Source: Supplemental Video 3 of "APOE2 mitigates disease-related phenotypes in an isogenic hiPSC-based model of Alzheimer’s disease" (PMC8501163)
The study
The authors use human induced pluripotent stem cell (hiPSC) lines carrying familial Alzheimer's disease mutations, gene-edited into matched APOE3 and APOE2 pairs. They differentiate them into mixed neural cultures, then separate these magnetically into CD44-positive astrocytes and CD44-negative neurons.

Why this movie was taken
It is part of checking the functional identity of the separated populations. The cells come from the unedited APOE3/3 line with an APP duplication (APPdp). They are loaded with Fluo-4-AM (green, brighter when calcium rises; astrocytes 0.5 µM for 15 min, neurons 1 µM for 30 min, so brightness is not directly comparable between them). No stimulus is described; the activity is spontaneous. Single panel: the label reads APPdp E3/3 ASTROCYTE in the first frame and APPdp E3/3 NEURON in the last, so two clips appear to run in sequence, probably with the clock restarting. Inverted fluorescence microscope, 20x objective, 80 ms exposure, one frame per second for 300 s. The printed clock appears to be min:s. No scale bar.

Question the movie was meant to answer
What spontaneous calcium activity, if any, does each separated population show over time, and do the two differ?

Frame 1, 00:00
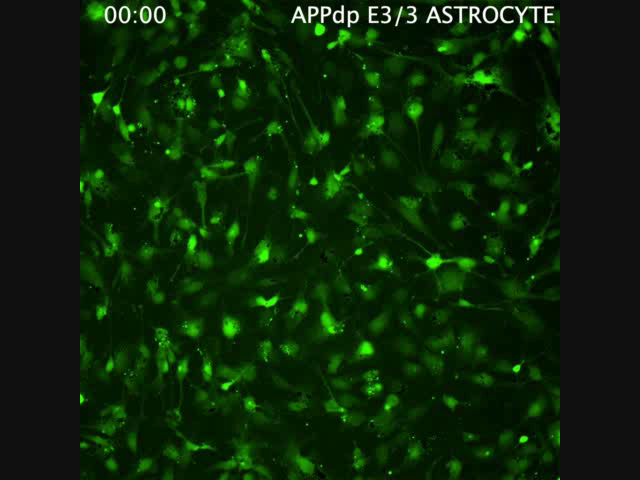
These are CD44-selected human astrocytes, derived from iPSCs that carry an extra copy of APP on an unedited APOE3/3 background, and the question is whether they generate calcium signals without a stimulus. Astrocytes barely fire action potentials. In other preparations, their cytosolic calcium rises mainly when Gq-coupled receptors for ATP or glutamate produce IP3, which opens IP3 receptors on the ER, with some entry across the plasma membrane. SERCA and plasma-membrane pumps then restore rest, so events usually last seconds to tens of seconds. They can spread to neighbours through gap junctions or released ATP. One frame per second should catch such events, but would blur individual neuronal spikes.

At this moment the population is loaded with Fluo-4 and its membranes are retaining the dye. Broad, flat cells lie among spindle-shaped ones, some extending long thin processes toward neighbours, so a connected network is plausible. Bright and dim somata are intermixed with no wave front, but a single frame cannot separate raised calcium from greater dye uptake or a thicker, rounded cell body. The bright puncta in and around some cells are probably dye trapped in organelles or debris. Activity will have to appear as each cell changing against its own baseline.

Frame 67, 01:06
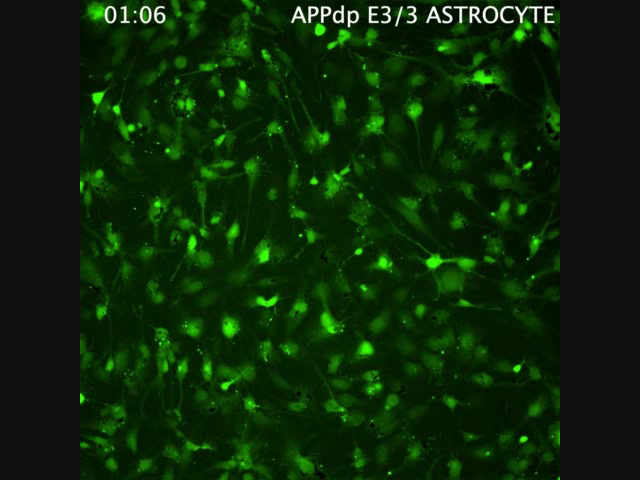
Most astrocytes stay near their resting calcium level through the first minute, but a few produce small spontaneous rises. One flat cell brightens in Fluo-4 by about 40% at 00:12 and is back near its start by about 00:20. The base of a thin process brightens from about 00:18 and fades by 01:00, and a spindle-shaped soma gains about a quarter by 00:20 and recovers slowly. Each event stays in its own cell, and no wave passes between neighbours.

A rise and recovery within ten seconds fits a brief IP3-driven release from the ER that pumps clear at once. A change confined to one process suggests that release can also stay local. The small spot that lights up inside another flat cell from about 00:04 to 00:30 could be such a local release, or a dye-filled vesicle moving through focus.

The other somata keep their rank: bright ones, including the process-bearing cell joined to its neighbour, stay bright, and dim, flat ones stay dim. Those differences probably reflect dye loading and cell thickness more than calcium. Without a stimulus, this says nothing about whether the cells could respond to ATP or glutamate.

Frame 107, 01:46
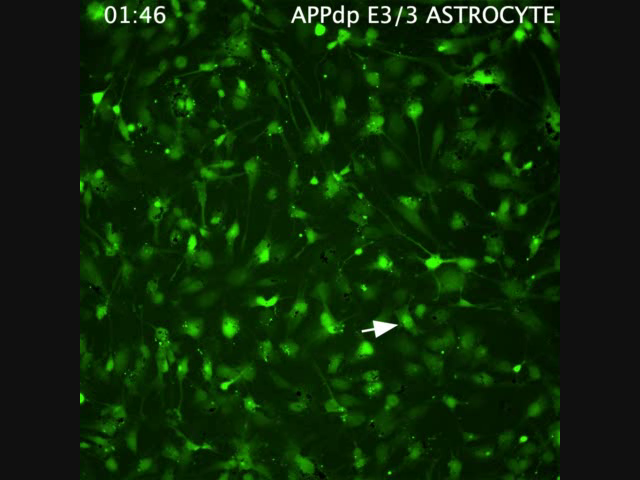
One astrocyte now produces a large spontaneous calcium rise. The cell the authors mark with an arrow was barely distinguishable at 01:06. Its Fluo-4 signal starts up at about 01:10, lights the soma and short processes by 01:12 and peaks near 01:20 at almost three times its starting level. It then loses about a quarter of that rise by 01:46. Cells touching or close to it do not follow, so no wave spreads.

A rise over about ten seconds and a slow, incomplete recovery fit ER release through IP3 receptors, probably prolonged by store-operated entry while SERCA and plasma-membrane pumps lag behind. That course is far slower than the calcium signal of a single neuronal spike. The trigger is unknown: local ATP or glutamate could act on this cell, but so could illumination stress or early injury, although the cell retains its dye. Full recovery would argue against injury.

A second astrocyte, a spindle-shaped cell beside the long process of the bright process-bearing cell, rises from about 01:24. Its granular end gains over 60% by 01:38 and stays up. It lies several cell widths from the marked cell, and the cells between do not change, so the two probably act independently.

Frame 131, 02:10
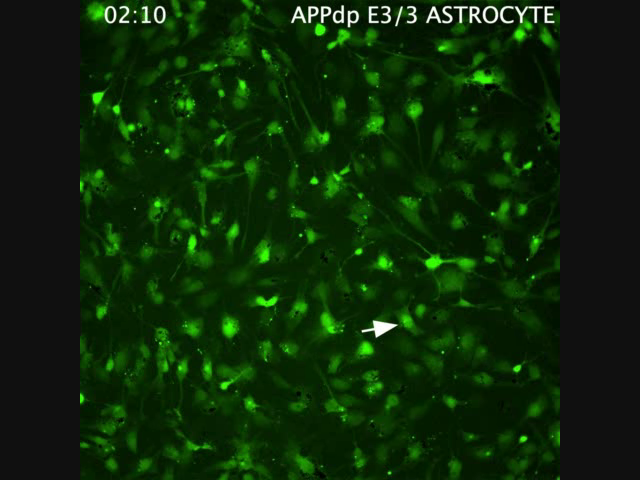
The marked astrocyte holds its calcium up instead of returning to rest. From 01:46 to 02:10 its soma and short processes dip slightly in Fluo-4 and then edge back up, so the signal has now lasted about a minute. The slow recovery I described earlier is better read as a small early decline onto a plateau.

ER stores alone would probably not sustain this for so long, since pumps keep removing calcium from the cytosol. A plateau suggests continued entry, perhaps through store-operated channels, or weakened extrusion. Fluo-4 releases calcium far too quickly to explain the delay. Injury remains possible, but the cell keeps its dye and its shape, which argues against membrane rupture.

The spindle-shaped cell beside the long process loses about half of its own smaller rise over the same time, so calcium is being cleared there while the marked cell stays loaded. No other cell shows a clear new rise, including those closest to the marked one. A minute of raised calcium has therefore not visibly recruited its neighbours.

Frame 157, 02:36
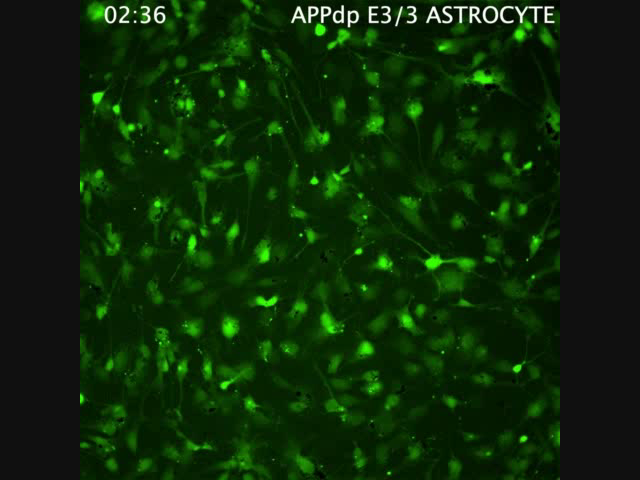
The marked astrocyte renews its calcium rise instead of recovering. Its Fluo-4 signal sags slightly until about 02:20, then climbs from about 02:28 to 02:36 in both the soma and the processes, back to about its first peak. A second climb on top of the plateau suggests another round of ER release or a fresh increase in entry. Bleaching cannot produce it. The cell keeps its outline, so there is still no sign of membrane rupture, although early calcium overload is not excluded.

Other astrocytes are active too. A small, ragged-edged cell well away from the marked one rises by about two thirds within four seconds of 02:22 and is back at rest by about 02:34, a typical shape for one ER release followed by pumping. A brighter, vacuolated cell far from both brightens by a third at 02:24 and recovers over the next ten seconds. The spindle-shaped cell beside the long process also has a small second rise near 02:34.

The cells between these sites do not change. The events therefore look like separate releases within about fifteen seconds, not a wave. The flat cell now visible beside the marked one was hidden under the arrow and is not evidence of recruitment.

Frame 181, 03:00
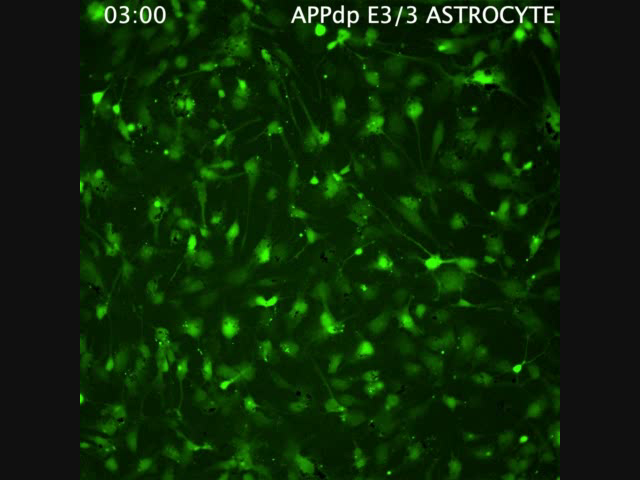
The marked astrocyte stays loaded with calcium, now for about 1 min 50 s. After its renewed rise, its soma and short processes lose only a little Fluo-4 signal by 03:00 and remain above their level of 02:28. The upturn at 02:36 was therefore lasting, and probably reflects a second release or increased entry.

A plateau this long still points to continued calcium entry or weak extrusion more than a single emptying of the ER. The intact outline argues against rupture, but without recovery, slow calcium overload stays possible.

The spindle-shaped cell beside the long process of the bright process-bearing cell moves the other way, easing back toward its own starting level. The process-bearing cell itself holds steady. One small region of a granular cell brightens from about 02:46 and is still up at 03:00, which could be a local release that does not fill the cell, or bright contents shifting within it. No rise passes from one cell to the next, so activity in this interval stays local.

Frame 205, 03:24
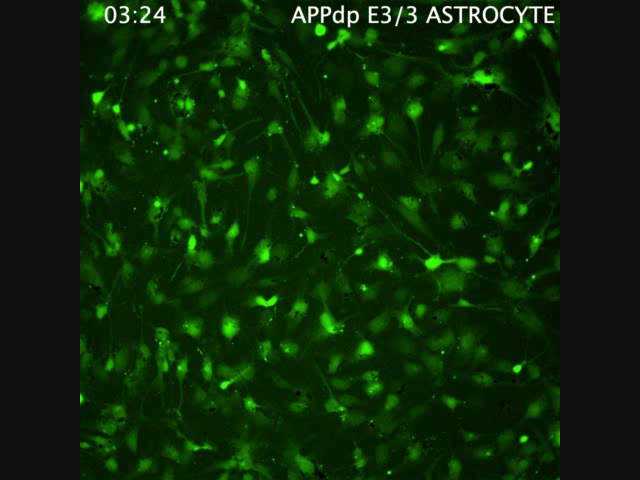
The marked astrocyte begins to clear its calcium. Its soma still stands well above its starting level at 03:24, but the Fluo-4 signal falls from about 03:15, and the short processes fade with it. The loss since 02:36 is about a quarter of the rise in the soma. Bleaching alone does not explain it, since other bright somata hold their level. Falling entry, or extrusion catching up, would fit, and a cell that clears calcium is less likely to be dying.

Another astrocyte makes a complete transient. A flat cell with a thin side process, well away from the marked one, brightens at about 03:12, by about 50% in its dimmer part and about 30% in its body. It is back at rest by 03:24. Soma and process brighten together within two seconds, so the signal fills the cell. That course fits one brief ER release that SERCA and plasma-membrane pumps clear, and makes the marked cell's two-minute plateau look unusual.

The spindle-shaped cell beside the long process changes little until about 03:20. No wave links these cells.

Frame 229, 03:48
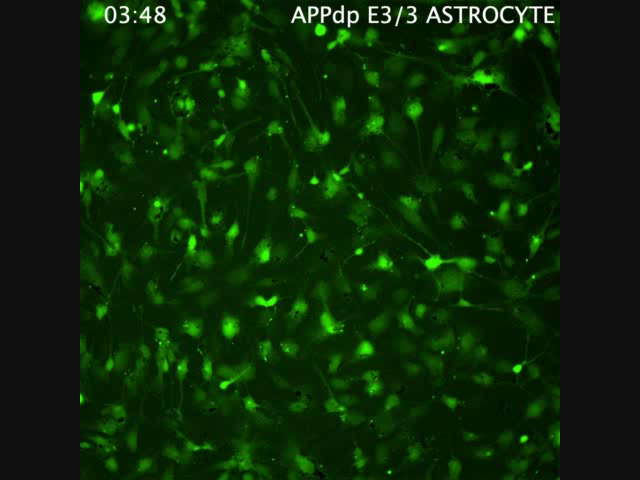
The marked astrocyte now recovers. Its soma loses about half of its remaining excess Fluo-4 signal between 03:24 and 03:48, and its short processes fade as well. After more than two minutes of raised calcium, removal finally exceeds entry. SERCA and plasma-membrane pumps were therefore probably working throughout, and the plateau is best explained by entry that has now declined, perhaps as store-operated channels close. Recovery with an intact outline also argues against lasting injury or rupture.

The spindle-shaped cell beside the long process gains calcium again, rising modestly to about 03:34 and holding there. Its third small rise suggests slow, repeated release in one cell, with no matching change in the process next to it.

Most other cells keep a steady level. Slight fading of dim, flat cells and fine processes elsewhere is shared by unconnected cells, so bleaching, dye loss or a small focus change is more likely than a coordinated fall in calcium. Very brief or process-confined signals could still be missed.

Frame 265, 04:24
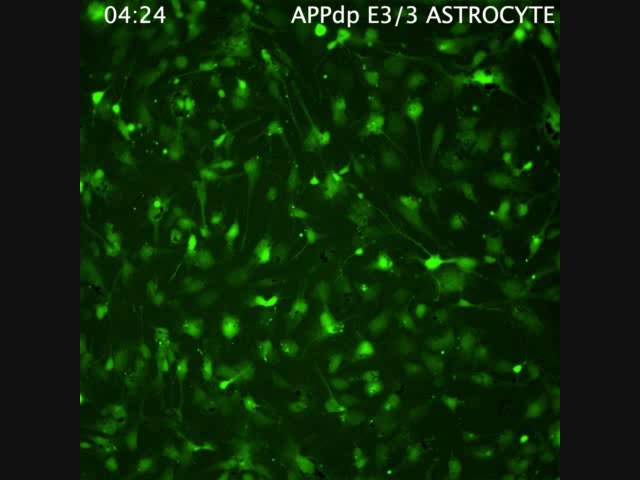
The marked astrocyte approaches rest. By 04:24 its processes are almost back to their starting level and its soma keeps only about a fifth of its earlier rise, so the calcium load has lasted roughly three minutes from start to near-recovery. ER release could have started it, but entry must probably have sustained it. The return argues against calcium overload in a dying cell. The processes reach baseline ahead of the soma, as expected where the ratio of membrane to volume is high.

Other astrocytes stay active on a smaller scale. A dim, elongated cell rises by about 40% from 03:54 to 04:00 and has recovered by about 04:12. The spindle-shaped cell beside the long process climbs slowly to a further small peak near 04:16, and another flat cell starts to brighten from about 04:18. None recruits the cells around it.

Spontaneous signalling is therefore sparse but varied: brief releases cleared within about fifteen seconds, slow repeated rises, and one long plateau that has now largely resolved. Contacts between the cells have not visibly passed any of these signals on.

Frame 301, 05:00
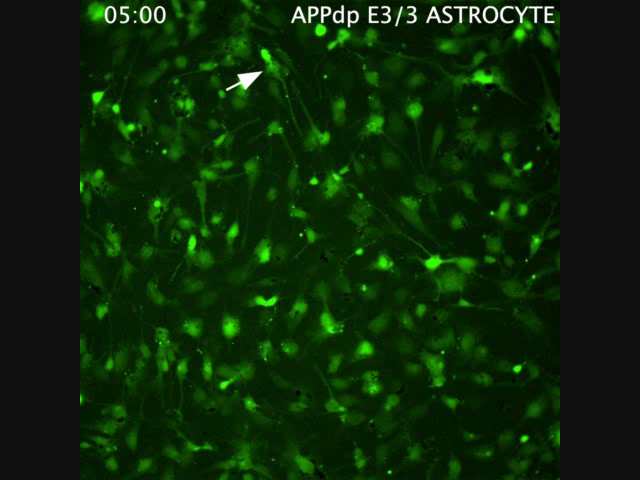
A second astrocyte, which the authors now mark, produces a strong spontaneous calcium rise. Its Fluo-4 signal starts up at about 04:26, is strong in the flat part of the cell by 04:36 and reaches the far part of its long process about five seconds after the cell body. By 05:00 the flat part and the process have lost more than half of the rise, while the compact, very bright body at the end has barely declined.

A rise over about ten seconds and a fall over tens of seconds fit IP3-driven ER release followed by SERCA and plasma-membrane pumping. The delay along the process suggests release spreading within the cell, from one IP3-sensitive site to the next. The cell near the end of the process does not follow, so the signal stops at the cell border.

From 04:52 a third, previously dim astrocyte lights up, far from this one but only a few cell widths from the first marked cell. Its signal starts at one end, crosses the cell in about eight seconds and is still high at 05:00. Since the first cell is near rest and the cells between stay quiet, this start is probably independent.

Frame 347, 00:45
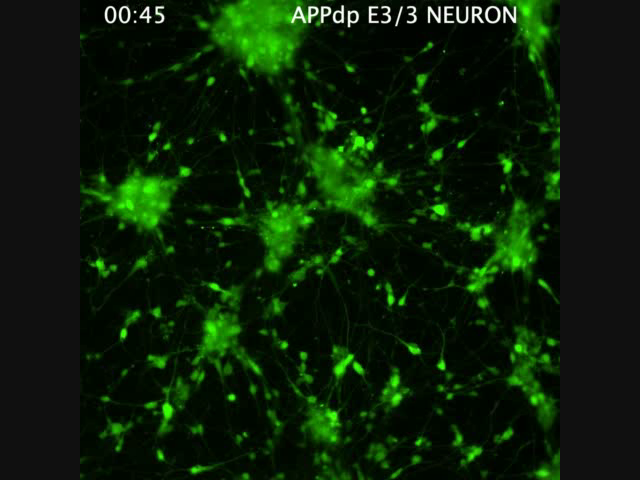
The movie now turns to the CD44-negative neurons, and several of them are already active. Many small, compact somata gather into dense clusters, joined by thin neurites and bundles, with single cells scattered between, as is common when cells adhere to each other more strongly than to the substrate.

A small soma on the neurite bundle between two clusters flashes twice in Fluo-4, near 00:15 and 00:25, and recovers by about 00:40. An isolated soma off the edge of another cluster rises at 00:15 and decays over about half a minute. A cell within a cluster at the edge of the field more than doubles at 00:35 and is still high at 00:45. More than a dozen cells show some rise of this kind, each at its own time.

Other human iPSC-derived cortical neurons show spontaneous Fluo-4 transients averaging about six seconds that depend on sodium and voltage-gated calcium channels (PMC6937972). Short spike bursts are therefore a likely source, with added ER release in the slower cells, although voltage is not recorded here. Most other somata hold steady, their brightness set by dye load and overlap. The clusters never brighten as a whole, so the neurites carry no shared burst.

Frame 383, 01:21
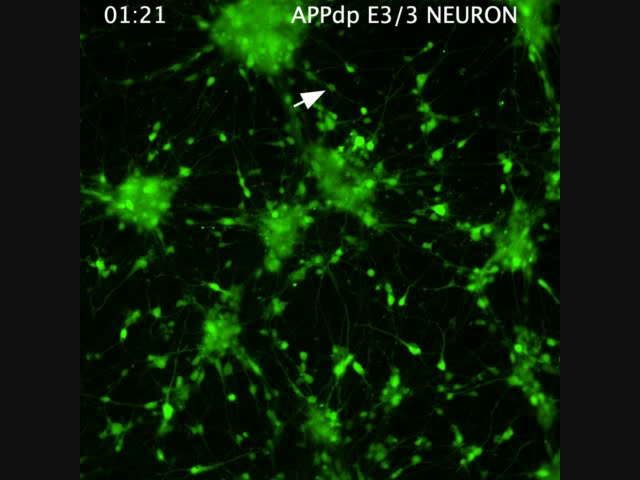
The cell the authors mark fires two brief, spontaneous calcium transients. The small isolated soma, lying between two clusters, is dim through 00:59. It brightens about threefold in Fluo-4 by 01:03, falls back most of the way by 01:11, rises again at 01:15 and is close to its starting level by 01:23.

Each rise takes about two to four seconds and each fall under ten, longer than a single action potential usually gives in other neurons. A short burst of spikes opening voltage-gated calcium channels, perhaps with added ER release, is more likely, and pumps and Na⁺/Ca²⁺ exchange would then clear the calcium. Two events twelve seconds apart suggest repeated bursting. Calcium alone cannot prove that the cell fired or is a mature neuron, and the quick return argues against injury.

Other cells act on their own schedules. A soma at the edge of a nearby cluster rises at 00:49 and fades over about half a minute, another small soma rises near 00:59, and the isolated soma active at 00:15 rises again at 01:17. None of these matches the marked cell's timing, so there is no sign of synchronous network activity.

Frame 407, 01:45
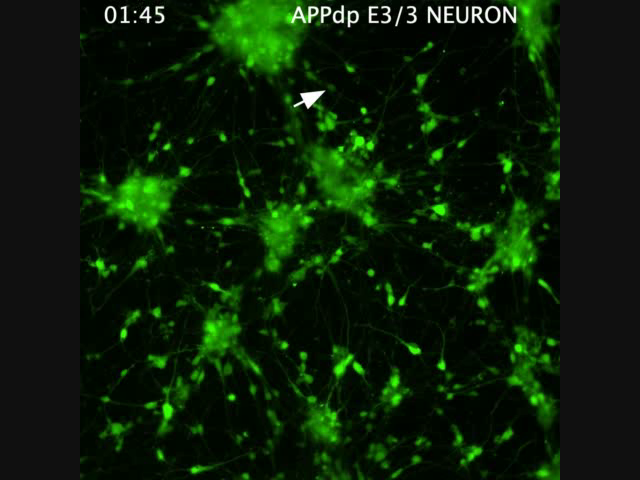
The marked neuron returns to quiet and completes its recovery. Its soma fades a little further after 01:21 and stays dim through 01:45, with no third transient. The cell therefore clears its calcium load and holds a low resting level, probably through plasma-membrane pumps, Na⁺/Ca²⁺ exchange and SERCA. Two events followed by about half a minute of silence fit occasional bursts better than steady pacemaking.

Elsewhere other cells take over. A scattered soma far from the marked one climbs from about 01:27 to 01:35, more than doubling its Fluo-4 signal, and is mostly recovered by 01:45. A rise over several seconds suggests a train of spikes, or ER release added to entry. A soma near the marked cell, which rose in the previous interval, rises a second time near 01:37, and a granular soma below the central cluster also flickers upward near 01:30.

These cells do not fire together, and the clusters and their neurite bundles show no shared rise. The fraction is thus asynchronously active, with each cell quiet most of the time. Sparse synaptic drive or immature excitability could explain the lack of coordination.

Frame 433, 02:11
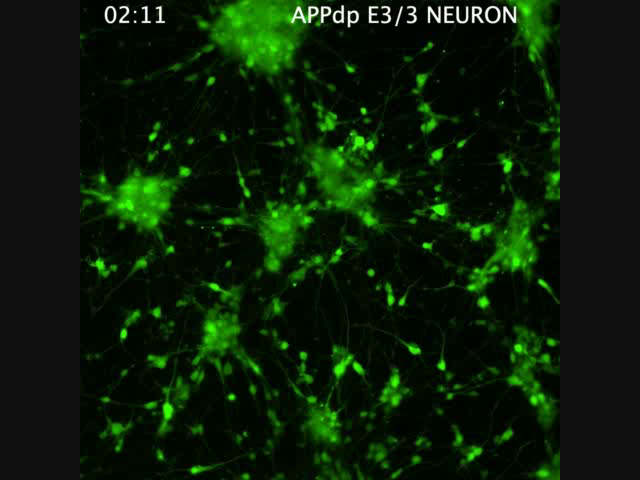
The marked neuron fires again. Its soma more than triples in Fluo-4 between 01:47 and 01:51, a transient as large as its first, and two smaller rises follow near 01:59 and 02:05 before it returns to near rest by 02:11. It therefore bursts repeatedly, clearing its calcium within about ten seconds each time. Its bouts are now about 50 seconds apart, which suggests slow, intermittent excitation, either intrinsic or from sparse synaptic input.

Several other cells rise in the same interval. A soma at the end of a neurite from one cluster rises at 01:49 and fades only partly by 02:11. A round cell beside another cluster starts at about 01:57 and climbs to a plateau, and the small soma on the bundle between two clusters flashes at 02:05. The plateau cell fits sustained entry or ER release more than one short burst.

These starts are spread over twenty seconds and over distant sites. The clusters and neurites show no shared rise, so the connections are not carrying a population burst, which probably reflects sparse synaptic drive or immature excitability. Fainter fine neurites at 02:11 are more likely bleaching or compression than falling calcium.

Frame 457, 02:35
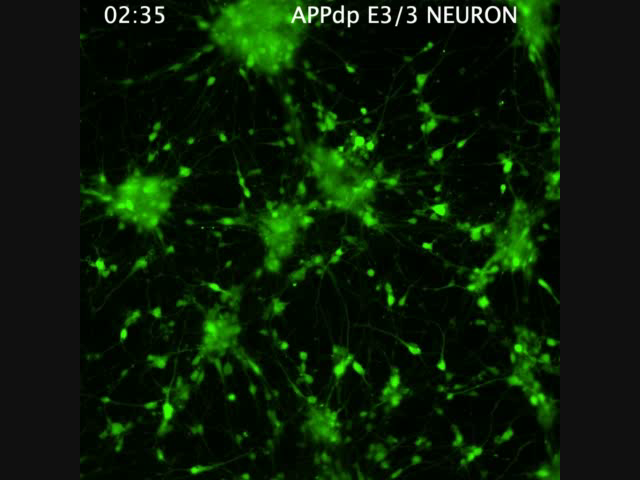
A small soma in the neuron fraction generates a spontaneous calcium rise that lasts much longer than a single spike. Lying just beyond the edge of one of the dense clusters, it is dim at 02:11, bright in Fluo-4 by 02:15 to 02:17 and still high at 02:35 after a second small rise near 02:31. It is not the cell marked earlier, but it had similar events at about 00:15 and 01:17. Its onsets are therefore about a minute apart, and it recovered each time, which makes injury unlikely.

A rise within four seconds followed by at least 20 seconds of raised calcium suggests repeated spike bursts or sustained depolarisation holding voltage-gated channels open, or ER release in an immature cell. Slow, regular repetition in one cell could come from an intrinsic oscillator, such as the filling and release of its ER store.

Other cells also rise separately: one beside the same cluster at about 02:19, recovering in about 20 seconds, and a scattered soma that nearly doubles by 02:33. The round cell that began to climb near 01:57 stays high. No cluster brightens as a whole, so activity remains asynchronous and within single cells.

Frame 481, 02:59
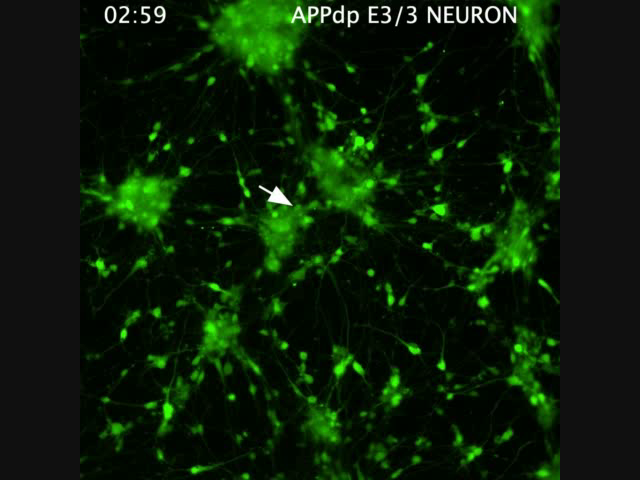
Several neurons rise one after another. The small cell the authors mark from 02:47, at the edge of a dense cluster where a bridge of cells and neurites leads to the next one, brightens in Fluo-4 by about 40% at 02:55 and is back near its start by 02:59. So fast a rise and fall fits a short burst of spikes opening voltage-gated calcium channels, though overlapping cells dilute its signal.

The isolated soma marked earlier fires again at 02:45 and at about 02:59, some 50 seconds after its last bout. The small soma on the bundle between two clusters flashes near 02:55, a scattered soma rises near 02:51, and a round soma on the lower edge of the largest cluster brightens from about 02:45 and stays partly raised. The soma that rose at 02:15 loses most of its rise by 02:59, so it is clearing its load.

Neither cluster joined by the bridge brightens as a whole, so the bridge is not carrying a sustained burst. Many cells being active at different moments suggests independent excitation with little recruitment, from sparse synaptic drive or immature excitability.

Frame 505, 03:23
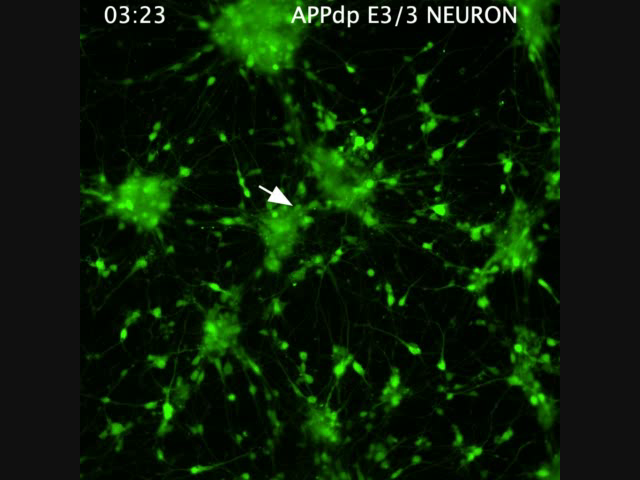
The cell at the arrow keeps producing brief calcium transients. Its Fluo-4 signal rises at about 03:01, slightly at 03:09 and again at 03:21, falling within a few seconds each time. Such frequent, small rises suggest repeated short spike bursts in one cell, with pumps and Na⁺/Ca²⁺ exchange clearing each load before the next. The cluster it touches does not follow.

The isolated soma off the edge of another cluster, mostly recovered by 03:11, doubles its signal again by 03:17. Its onsets stay about a minute apart, which strengthens the case for a slow rhythm within the cell. A soma between two clusters rises from 03:05 to 03:11 by about three quarters and is fading at 03:23. The soma on the neurite bundle flashes twice, at 03:03 to 03:19, and the first marked soma clears its latest event.

These starts do not line up beyond what independent cells would give, and no cluster brightens as a whole. The neurites still carry no prolonged, shared burst, probably because synaptic drive is sparse or the cells are immature. A few cells thus generate most of the activity while the majority hold a steady baseline.

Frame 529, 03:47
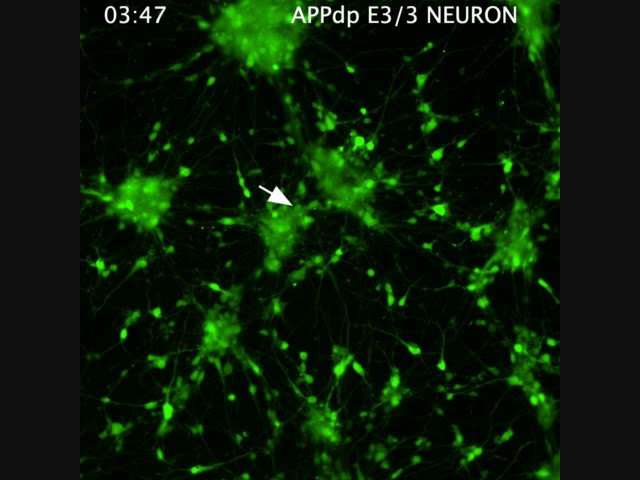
The cell at the arrow goes through its most active stretch. Its Fluo-4 signal jumps by about 40 to 50% at 03:29 to 03:33 and again at 03:41, and is back near its low level by 03:47. Closely spaced rises that partly add together fit repeated spike bursts opening voltage-gated channels faster than pumping and Na⁺/Ca²⁺ exchange can clear the calcium.

The soma between two clusters that rose earlier completes its transient, returning to its starting level over about half a minute. A soma in a small cluster, which started at about 03:21, climbs slowly to a peak near 03:37 and is mostly recovered by 03:47. Its gradual rise suggests ER release or a long spike train more than one short burst. The isolated soma with the one-minute rhythm decays toward rest, with a small second bump near 03:37.

No cluster or neurite bundle rises as a whole, so activity stays within single cells. The range from a few seconds to half a minute suggests that these cells differ in their firing, their ER contribution or their clearance, as a fraction of mixed maturity would.

